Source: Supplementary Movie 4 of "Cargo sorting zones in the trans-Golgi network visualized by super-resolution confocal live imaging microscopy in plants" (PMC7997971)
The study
The authors use fast, high-resolution spinning-disk confocal microscopy (SCLIM) in living Arabidopsis thaliana roots to examine where proteins of the trans-Golgi network (TGN, a sorting station for proteins leaving the Golgi) are located and how they move.

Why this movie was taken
It is part of a set comparing clathrin with two adaptor complexes, AP-1 and AP-4, over time; this one shows AP-4. Seedlings express AP4M-GFP (green, the μ-subunit of AP-4, an adaptor previously linked to TGN-to-vacuole traffic) and CLC2-mKO (magenta, clathrin light chain 2, a vesicle coat protein). Overlap looks pale or white. No separate TGN or Golgi marker is shown. The cell is an epidermal cell in the root elongation zone, with no drug or mutation mentioned. Single panel, a deconvolved 3D reconstruction from z-stacks; X and Y axes are drawn. Nine frames, about 3.1 s apart, clock 0.0 to 24.8 s. Scale bar 1 µm. The white arrowhead was added by the authors.

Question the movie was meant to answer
How do the AP-4 and clathrin signals lie and move relative to each other over time?

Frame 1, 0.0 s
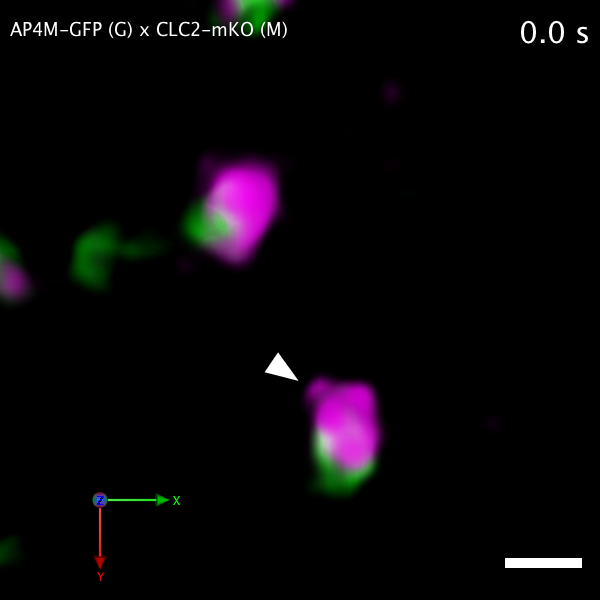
The trans-Golgi network (TGN) of this elongating root epidermal cell is scattered as many small, mobile compartments, each sorting cargo leaving the Golgi toward the vacuole, the plasma membrane or elsewhere. Adaptor complexes are recruited to the TGN membrane, capture cargo tails and help shape carriers; some also recruit clathrin, whose lattice curves the membrane into a bud. AP-1 is a classic clathrin partner, whereas mammalian AP-4 works without clathrin (PMC12519218), so the movie tests whether plant AP-4 shares a membrane zone with clathrin and moves with it.

At the start, the two proteins share compartments but peak in different places. On the marked compartment CLC2 fills most of the body, while AP4M is strongest as a cap at the opposite end and runs up one flank; weaker AP4M also lies over about a third of the clathrin area. On the compartment above it, AP4M sits on one flank, mostly over the clathrin edge. This suggests, though without a TGN marker cannot prove, that one TGN holds distinct AP-4 and clathrin zones that touch or partly stack in this view. Each CLC2 patch is about a micrometre across, far larger than a single coated vesicle, so it probably represents many coats on one membrane. A small CLC2 protrusion at the arrowhead, on the side away from AP4M, could be a forming carrier. Another AP4M structure, with a thin extension, has no detectable CLC2, so AP-4 can apparently occupy membrane without much clathrin.

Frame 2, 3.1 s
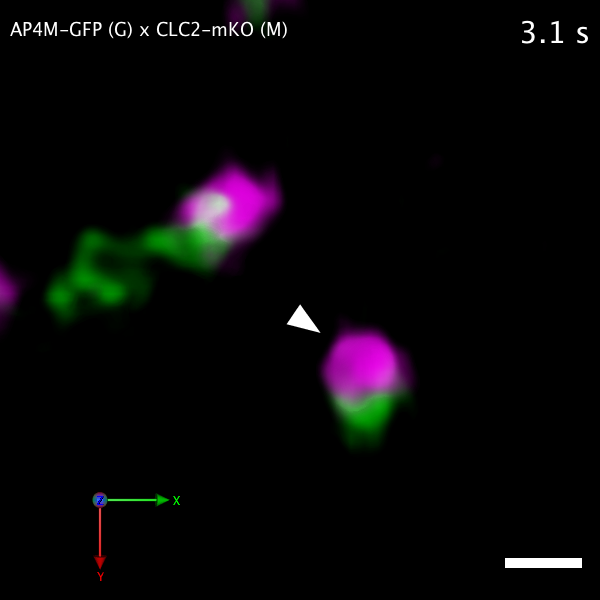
The AP-4 and clathrin zones of the marked compartment travel as one unit while becoming more distinct, which supports their sitting on the same TGN or on tightly tethered membranes. Both move nearly 0.8 µm in 3.1 s (about 0.25 µm/s), with CLC2 leading and AP4M trailing. AP4M withdraws from the flank and body of the clathrin zone into a rear cap, so overlap falls from about a third to a fifth of the clathrin area; sorting of the coats or rotation of the compartment could do this. Plant Golgi bodies move by myosin and actin, either directly or with the streaming cytoplasm (PMC8514473), so that is the probable drive, though neither is labelled here. The CLC2 protrusion is no longer distinct and no separate CLC2 spot appears nearby, so it may have been reabsorbed, turned out of view, or released as a carrier too dim to see.

At the other compartment, AP4M-positive membrane nearly doubles in area: the CLC2-poor structure is now a branched, loop-like form whose arm reaches the clathrin-bearing body, with strong overlap in one patch. It may therefore be an extension of that TGN rather than an independent structure, although close apposition, or membrane rising into the imaged volume, could look the same.

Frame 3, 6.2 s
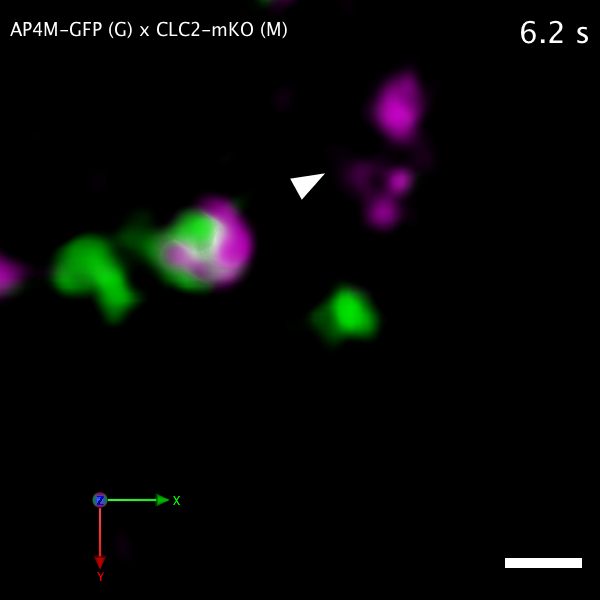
The marked compartment's clathrin appears to part from its AP-4 zone and break into a string of pieces. The CLC2 body that was docked to AP4M is gone; beside and ahead of the arrowhead lie one larger and several smaller, dimmer CLC2 pieces with no detectable AP4M, joined by very faint CLC2 and together holding about two-thirds of the earlier clathrin signal. A compact AP4M structure is left almost a micrometre behind them, with no CLC2. If these are the same structures, the centre of the clathrin signal moved about 2.9 µm (0.9 µm/s) and AP4M about 1.2 µm.

The earlier joint movement therefore reflected a breakable link. Probably the clathrin-bearing membrane tore or pinched away and either stretched into a beaded strand or fragmented into carriers or smaller TGN pieces, perhaps pulled by myosin, while AP-4 kept its own membrane. Coat loss alone would not explain displaced CLC2 pieces, but the break fell between frames, so a newly arrived clathrin compartment remains possible.

At the neighbouring compartment the zones stay together: CLC2 curves around an AP4M core and overlaps it over more than half of the clathrin area, probably because the zones wrap or stack in this view. The branched AP4M arm has filled in to a brighter, more solid piece, leaving only a faint bridge.

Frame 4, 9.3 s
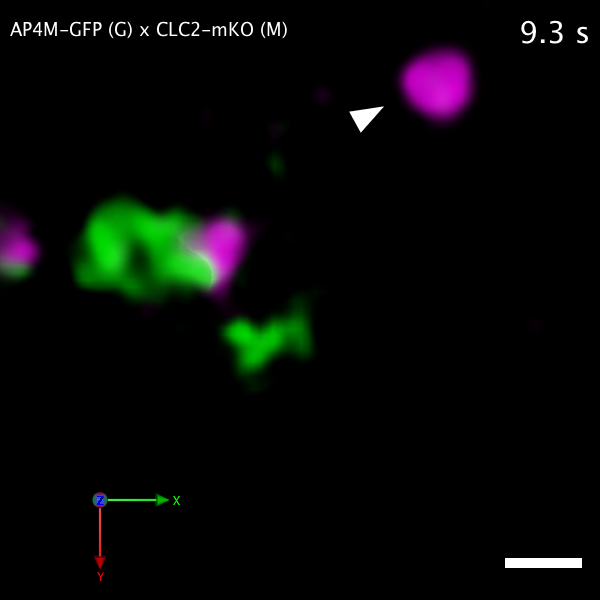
The separation of the two proteins deepens: clathrin and AP-4 from the marked compartment now travel in opposite directions, so they no longer share one moving membrane. CLC2 advances about 0.6 µm, judged from its brightest piece, while the AP4M structure, if it is the same one, retreats about 1.1 µm toward the neighbouring compartment and spreads into a branched form. They now lie about 4 µm apart, and the clathrin body carries only a trace of AP4M.

The CLC2 pieces are replaced by one round body almost a micrometre wide that holds at least as much clathrin signal as all the pieces together, which weakens my earlier idea of lasting fragmentation into carriers. They probably coalesced or were parts of one stretched membrane; fast motion during the z-stack could also have split its image.

At the neighbour, AP4M forms a loop-like network continuous with the once nearly separate AP4M structure, probably by reconnection or close apposition. CLC2 there has shrunk to a wedge on one side. Overlap falls from more than half to about two-fifths of the clathrin area and gathers on the AP4M-facing side, so zoning sharpens as the membranes remodel. A very faint CLC2 tail points from this wedge toward the retreating AP4M structure, too weak to call a connection.

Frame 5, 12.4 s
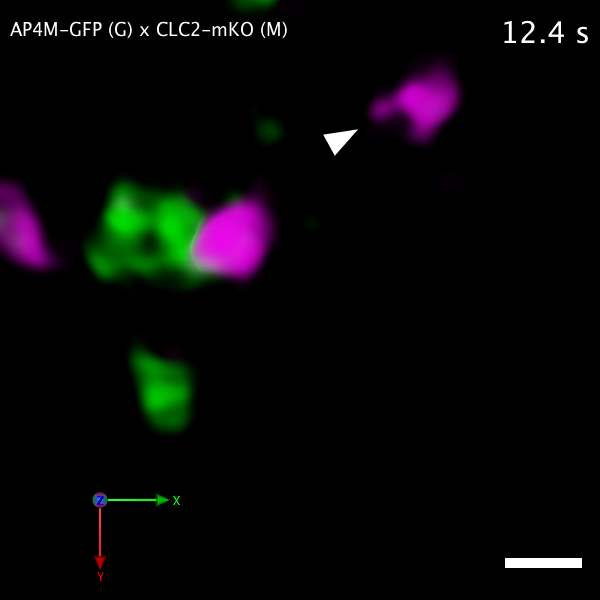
The freed AP-4 membrane keeps travelling while the clathrin body stalls, so the two now behave as independent compartments. The AP4M structure, if it is the same one, moves about 1.5 µm (0.5 µm/s), passing the neighbouring compartment without visibly joining it, and compacts from its branched form. Such a run is probably myosin-driven. The CLC2 body instead drifts back about 0.3 µm, leaving them some 5 µm apart. It has become irregular, with a small knob on the arrowhead side that could be a budding carrier or a membrane tubule; nothing has detached, and it still lacks detectable AP4M.

At the neighbour, CLC2 expands from a wedge to a body about a micrometre wide beside a still perforated AP4M network, with overlap mainly along their border. The earlier shrinkage was therefore reversible; rotation or membrane reshaping could explain it as well as rapid clathrin exchange. AP-4 and clathrin zones can thus stay paired here while another pair separates.

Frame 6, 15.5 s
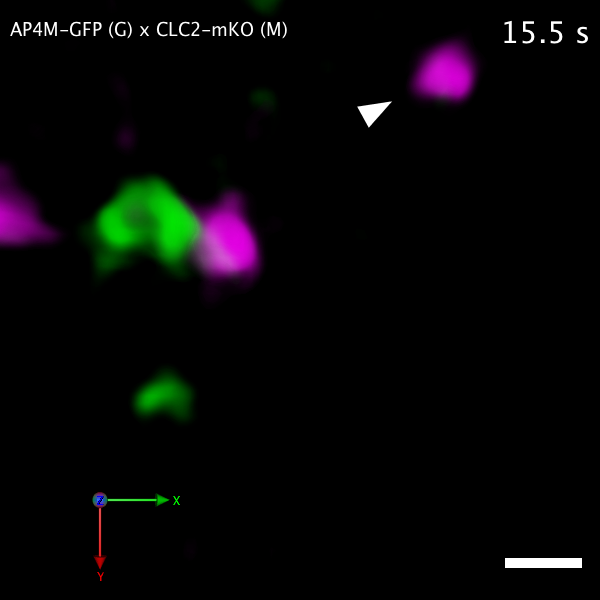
The two separated compartments swap behaviour: the clathrin body moves again, about 0.45 µm (0.15 µm/s), while the AP-4 membrane nearly stops, shifting only about 0.1 µm. They are now some 5.6 µm apart. Uncoordinated stop-and-go motion of this kind fits organelles that engage actin and myosin independently, as plant Golgi and TGN are known to do. The CLC2 body rounds up and loses its knob without a distinct CLC2 spot appearing nearby, so the knob was probably reabsorbed, though release of a dim carrier cannot be excluded. A trace of AP4M at its edge is too faint to count as recruitment. The stalled AP4M structure shrinks to a short, bent form, through membrane loss, coat release or rotation.

At the neighbour, the perforated AP4M network becomes a compact arch that still abuts CLC2. The overlap now spreads into the near side of the clathrin body, either because the zones intermix or because they lie on top of each other in this view.

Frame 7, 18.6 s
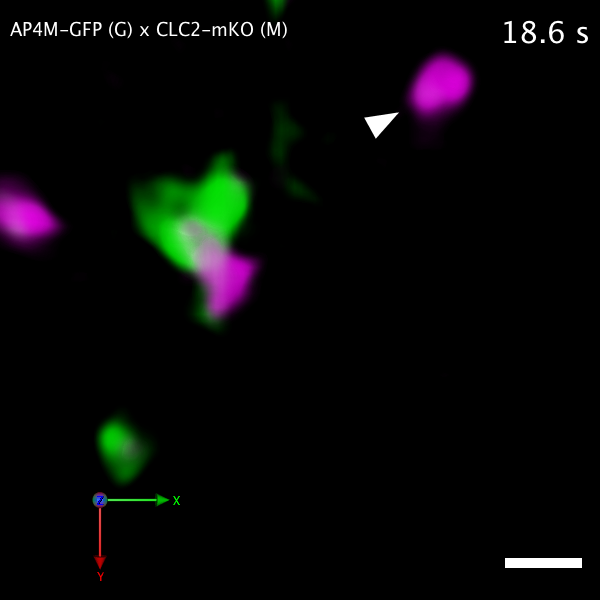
The neighbouring compartment reorganises as one unit: its AP4M network shifts about 0.6 µm and comes to lie over one end of the clathrin zone, while CLC2 narrows into a tongue reaching into the AP4M mass. Overlap follows this tongue for almost a micrometre and now takes in more than half of the clathrin area, while about two-thirds of the AP4M mass stays free of clathrin. This looks more like the pair turning and partly stacking in this view than the two coats blending, though mixing at the contact remains possible. A little AP4M also appears at the far end of CLC2, perhaps membrane wrapping behind it.

The separated pair swaps roles again. The AP-4 membrane resumes its run, about 0.9 µm (0.3 µm/s), while the clathrin body barely moves, and they end about 6.3 µm apart. The faint AP4M on the clathrin body persists at about the same low level, so it has not built up into a zone. The moving AP4M structure shows a tiny, weak CLC2 trace, too faint to call coat assembly. A thin, dim AP4M strand near the neighbour may be a tubule or a passing structure.

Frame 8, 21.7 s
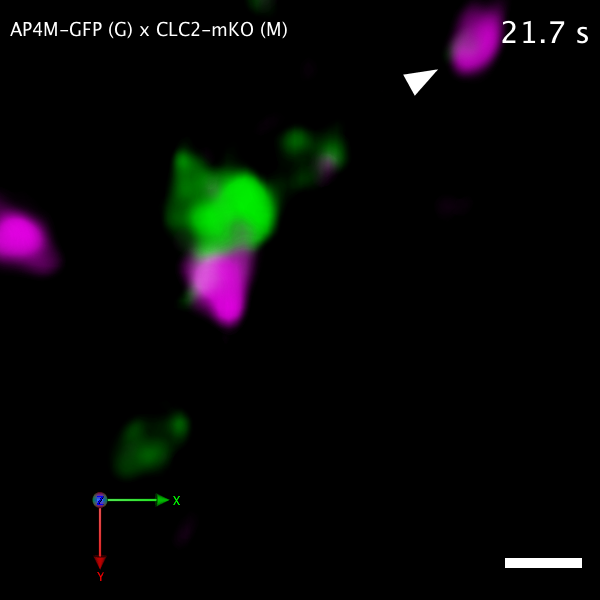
The neighbouring compartment sorts its two coats back into adjoining zones, which supports my reading that the earlier tongue of overlap came from turning and stacking rather than blending. CLC2 is again a compact wedge meeting the AP4M mass along a fairly straight border; overlap halves, to about a third of the clathrin area, and is confined to that border and one flank of the clathrin body, with a weak trace inside AP4M. The AP4M patch behind CLC2 has nearly gone.

The separated clathrin body elongates and runs about 0.7 µm (0.2 µm/s), while the AP-4 membrane, if it is the same one, reverses by about 0.4 µm, dims and gains a small knob. They are now about 6.7 µm apart. The faint AP4M on the clathrin body strengthens slightly at its rear, still far below an AP-4 zone; it could be residual adaptor or weak new binding. The weak CLC2 trace on the AP-4 membrane is lost, so it was not lasting coat assembly.

The thin AP4M strand has become a cluster of puncta near the neighbour, with a tiny CLC2 spot at one edge. This is probably a small compartment or tubule rising into view or remodelling; a connection is unproven.

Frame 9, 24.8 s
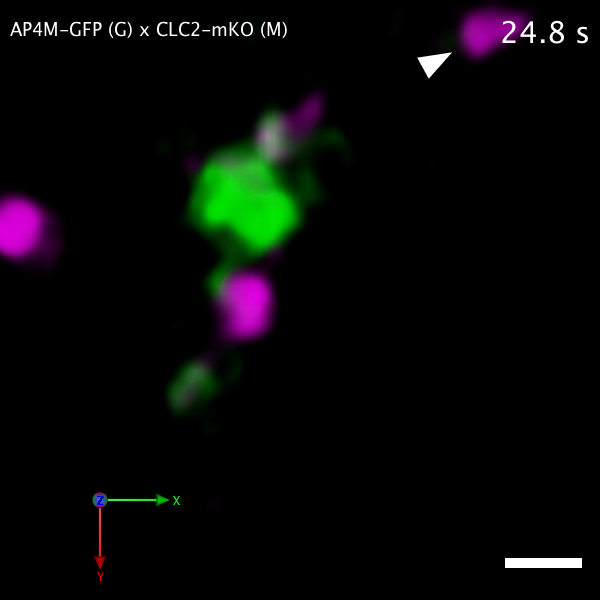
The neighbouring compartment begins to pull its two zones apart, perhaps an early stage of the separation already seen at the marked one. CLC2 rounds up and shifts about 0.45 µm away, opening a gap of about 0.3 µm where the straight border was. A thin AP4M arm still reaches its flank, with slight overlap there. The arm is probably a membrane bridge or tether under tension, though rotation could also expose the gap; whether it breaks is not shown.

On its other side the same clathrin body sends a thin, faint CLC2 strand to an AP4M structure about half a micrometre away. This is probably the freed AP-4 membrane, come back about 1 µm; CLC2 now streaks through roughly a third of it, where it had almost none before. AP-4 membrane that lost one clathrin partner may thus be meeting another, by a tubule or close contact, although the identity rests on proximity and one frame cannot show a lasting link.

On the side away from the gap, the faint AP4M cluster gives way to a small body carrying both proteins against the AP4M mass, with a CLC2 streak about half a micrometre long beside it. This could be a small TGN piece arriving or clathrin assembling locally; at this size, overlap cannot prove a shared coat. The distant clathrin body shifts only about 0.2 µm. Across the movie, the coats mostly adjoin or partly overlap, and their pairing is dynamic.

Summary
The TGN sorts cargo on small, mobile membranes, where adaptors and coats select cargo and shape carriers. Here AP-4 and clathrin mostly occupied adjoining, partly overlapping zones. At 0.0 s AP4M capped one end of the marked clathrin body and ran along its flank; by 3.1 s both had moved about 0.8 µm together and overlapped less, suggesting a shared TGN or tightly tethered membranes. By 6.2 s they had apparently separated: CLC2 lay in several faintly joined pieces without AP4M, then formed one body by 9.3 s. If the AP4M structure is correctly followed, the two moved independently with pauses and runs, reaching about 6.7 µm apart at 21.7 s. Actin and myosin probably drove this; plant Golgi bodies move at comparable speeds, about 0.7 to 1 µm/s in tobacco leaf cells (PMC8514473).

The neighbouring compartment kept its zones paired while remodelling. CLC2 curved around AP4M at 6.2 s, abutted an AP4M network at 12.4 s and overlapped it as a tongue at 18.6 s. By 24.8 s a gap had opened, with a thin AP4M arm still reaching the CLC2 body, while a faint CLC2 strand joined that body to what is probably the freed AP-4 membrane.

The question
AP-4 and clathrin lie mainly side by side with partial overlap, and their association is temporary. Joint movement at 0.0 to 3.1 s, separation at 6.2 to 9.3 s and a clathrin body with only a trace of AP4M through 24.8 s show this best. Overlap varied, from about a tenth of the clathrin area at 12.4 s to over a third at 6.2 s and 18.6 s; the broad overlaps probably reflect stacking, because distinct zones return. In the companion AP-1 movie, measured the same way, AP-1 covers about 80 to 100% of the clathrin area, and both bodies keep both proteins when the compartment divides, so AP-4 is much the weaker partner, allowing for display settings.

The movie answers the question partly. Relative positions are clear in this projected view, but the break fell between frames 3.1 s apart, so identities across it rest on the arrowhead and proximity. Without a TGN marker, one zoned TGN cannot be told from two attached compartments. Few compartments were seen, and weak or small overlaps cannot exclude some shared coats.

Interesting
1. The clathrin body keeps only a trace of AP4M (9.3 to 24.8 s) and loses about a quarter of its CLC2 signal by 18.6 s. In companion movies, clathrin bodies leave SYP61-labelled TGNs and an AP-1 body with little SYP61 or AP-4 travels away, so it could be a released secretory TGN fragment or carrier cluster. Confidence: moderate for separation, low for identity. Test: add TGN, Golgi and AP-1 markers with secretory cargo, and track faster.

2. AP4M membrane shifts between loops, perforated networks and compact masses within seconds (9.3 to 24.8 s). AP-4 may coat a tubular, reticular TGN region that forms carriers without clathrin. Confidence: moderate for remodelling, low for function, since rotation also changes shape. Test: image a membrane marker and vacuolar cargo, and compare *ap4* mutants.

3. At 24.8 s one clathrin body is reached by an AP4M arm across a new gap and sends a CLC2 strand to another AP4M structure. Zones may part and re-pair through thin bridges. Confidence: low, from one frame. Test: follow more events in faster volumes with a membrane marker, use correlative electron tomography, and see whether acute actin or myosin inhibition reduces separation.

